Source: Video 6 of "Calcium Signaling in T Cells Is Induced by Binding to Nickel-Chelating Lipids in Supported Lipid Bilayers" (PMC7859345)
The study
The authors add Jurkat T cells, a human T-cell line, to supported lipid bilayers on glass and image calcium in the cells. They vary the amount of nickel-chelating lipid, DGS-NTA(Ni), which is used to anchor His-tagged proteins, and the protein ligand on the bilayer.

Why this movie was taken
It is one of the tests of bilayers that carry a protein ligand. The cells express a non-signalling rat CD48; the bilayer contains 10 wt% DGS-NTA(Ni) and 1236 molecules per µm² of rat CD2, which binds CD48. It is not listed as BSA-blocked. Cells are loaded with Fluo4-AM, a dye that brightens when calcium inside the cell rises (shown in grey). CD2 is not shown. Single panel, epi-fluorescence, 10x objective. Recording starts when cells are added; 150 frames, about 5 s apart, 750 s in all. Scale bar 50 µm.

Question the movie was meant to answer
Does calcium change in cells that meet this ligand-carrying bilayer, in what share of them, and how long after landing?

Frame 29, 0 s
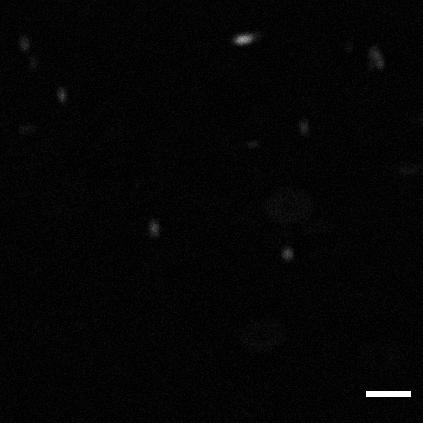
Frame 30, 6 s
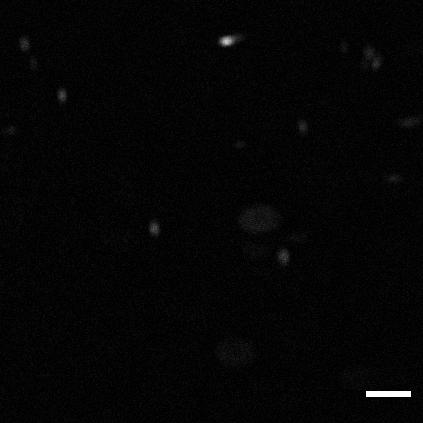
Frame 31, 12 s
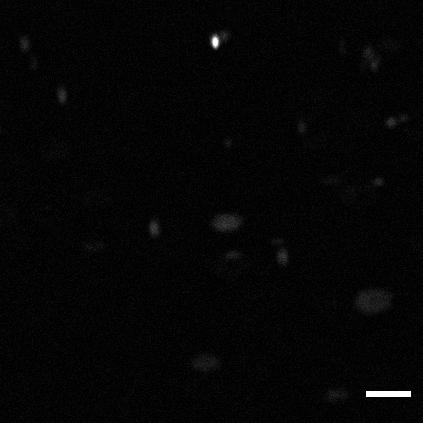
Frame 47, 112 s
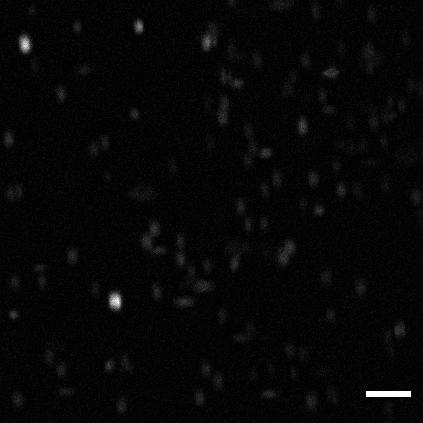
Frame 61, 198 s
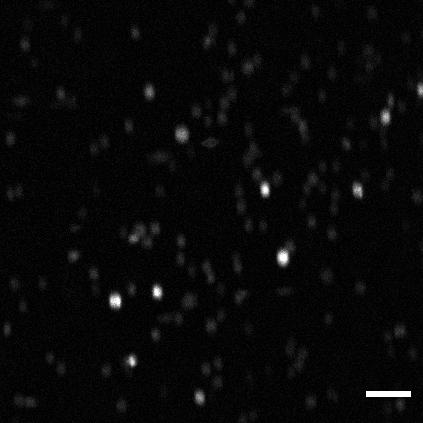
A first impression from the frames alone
Some of the first cells to land wait much longer than the typical cell, so the wait may not be set only by a cell's own contact time. All three cells hold position from frame 29 and all eventually fire. The outer corner cell rises by frames 45-47. The other corner cell stays dim until about frame 87 and is intense at frame 89. The left-of-centre cell is dim until about frame 102 and intense by frame 105. At 5 s per frame, the last two waited at least about 290 s and 365 s after frame 29, plus contact before it, against a measured median of about 150 s. If close contacts simply grew to a threshold, the earliest landers should be scattered around the same median. Long waits in early landers could reflect ordinary cell variation, or a movie-wide factor that builds up, such as warming, settling medium, released ATP or ageing of the bilayer. The notes measured delay from landing but did not ask whether delay shrinks for later landers. Only three cells support this.

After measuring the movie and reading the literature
Slow early T cells: no building-up signal
Two of the three early T cells picked out do wait over six minutes before their calcium rises, but tracking 367 cells shows no sign that anything in the dish builds up to speed cells along, because later arrivals respond less readily, not sooner.

Two limits first. The decisive test, a fresh second batch added late to the same bilayer, needs a new experiment. And one count favours the first reader: among the very first landers, 4 of 9 that fire wait 74 frames or more, against 2 of 49 in the next batch. That comparison was made after the slow cells had been picked out, so its p of 0.004 is too generous.

The three cells are there. They hold position and fire at frames 46, 88 and 102-103. They landed before the reader's zero, so the waits are about 190, 360-380 and 380-395 s. One is ordinary, two are long.

I tracked 367 cells, of which 156 fired. The first 150 gave a firing fraction of 0.63 and a mean wait of about 200 s, close to the published point for this experiment. Waits are broad, with SD half the mean, and 9 of 156 last 350 s or more. The authors' example traces include a wait near 480 s.

Are the first landers slow as a group? Counting unfired cells as censored, the first 14 produced 9 fires where 8.3 were expected. The excess of long waits is not repeated clearly in any of five other movies, and is reversed in the ligand-free one.

Does something build up? Then later landers should fire sooner. Instead hazard falls by a factor of 0.67 per 30 frames of later landing, 0.61 with doubtful tracks removed (130 fires). Four of five other movies agree clearly; the BSA-blocked one has too few events. Cells implanted in this movie showed the method would have found a speeding-up: true 1.61, recovered 1.56.

So the observation stands and a promoting build-up is not supported. The likeliest reading, about 80%, is ordinary variation between cells; a slower start for the first few cells of this movie remains possible. What sets any one cell's wait is untested.

The decline for later landers is measured but unexplained. It survives adjustment for neighbours and brightness and leaving out the first landers, yet within landers f46-101 alone it is not significant in this movie, and at fixed contact age it is not smooth in clock time. It also appears on OKT3 glass, so I infer settling order or cell preparation rather than the bilayer. Broad waits are already reported in the source and in CalQuo; only the split by landing time was not found in print.

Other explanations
1. Promoting factor that builds up (warming, ATP, bilayer ageing): no support; ratio below 1 in 6 of 6 movies at 2.5x, significant in 5. Neighbours within 20 px (whether or not lit) lower hazard in the main movie (log -0.30, z -3.3) and have no clear effect in 4 others. ATP, temperature and firing neighbours were not tested directly. 5%.
2. First few cells genuinely slower in this movie, e.g. alone on the glass or jostled by flow: 4/9 vs 2/49 for, 9 vs 8.3 overall and no repeat in 5 movies against. 12%.
3. Tracking or threshold artefact: the two waits are visible by eye. Implanted cells: true 0.99 recovered 0.93 (152 of 160 found); true 1.61 recovered 1.56 (155 of 160) with 7 false fires; late fires called 49/51, early 47/48. Done in the main movie only. 3%.
4. Identical fixed waiting time: does not fit the spread (CV 0.45); variable thresholds fit and are untested.
Against a simple clock-time decline: at fixed age the calendar hazard is not monotone in the main movie (age 50-80: 6.8, 24.3, 13.9, 5.8 per 1000; age 5-15 ends at 7.5), and quarters 2 and 3 of landers nearly coincide.

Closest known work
Nearest: PMC7859345 (source, opened): same assay, broad waits and traces; no landing-order analysis.
PMC4643230 CalQuo (opened, passages): histogram of landing-to-triggering interval in settling Jurkat cells, 113 +/- 40, N 366; different surface, passages read do not split by landing time.
PMC3893272 (opened, passages): onset times differ between Jurkat cells on anti-CD3 or anti-CD59; no landing order.
PMC7820804 (opened, passages): rat CD2 bilayers, average time to first calcium peak; no landing order.
PMC9718779 (abstract only): delay from one TCR binding event to LAT condensation; a different step.
Left as new: only the split by landing time, with unknown cause.

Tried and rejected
A check used wrong coordinates, redone in 15. First tracker fragmented cells, replaced. First injection run gave no output, rerun. In a check the first null batch of 80 had a chance true ratio of 0.71, recovered as 0.69; the pooled 160 is quoted. Threshold 1.8x, track fragments, landing cut at f100, neighbours and brightness (landing ratio 0.68, z -3.0) do not remove the decline. Correction: landers f31-45 firing within 24 frames are 12 of 49, not 13. In clean tracks, landers f2-30 in the main movie fire within 40 frames in 2/10 against 27/67 for f31-45, which favours the reader's point. Movie 8 undercalled (0.33 vs published 0.52). Not run: a late second batch (needs an experiment). Movies 1, 2, 9 not opened (limit of five).

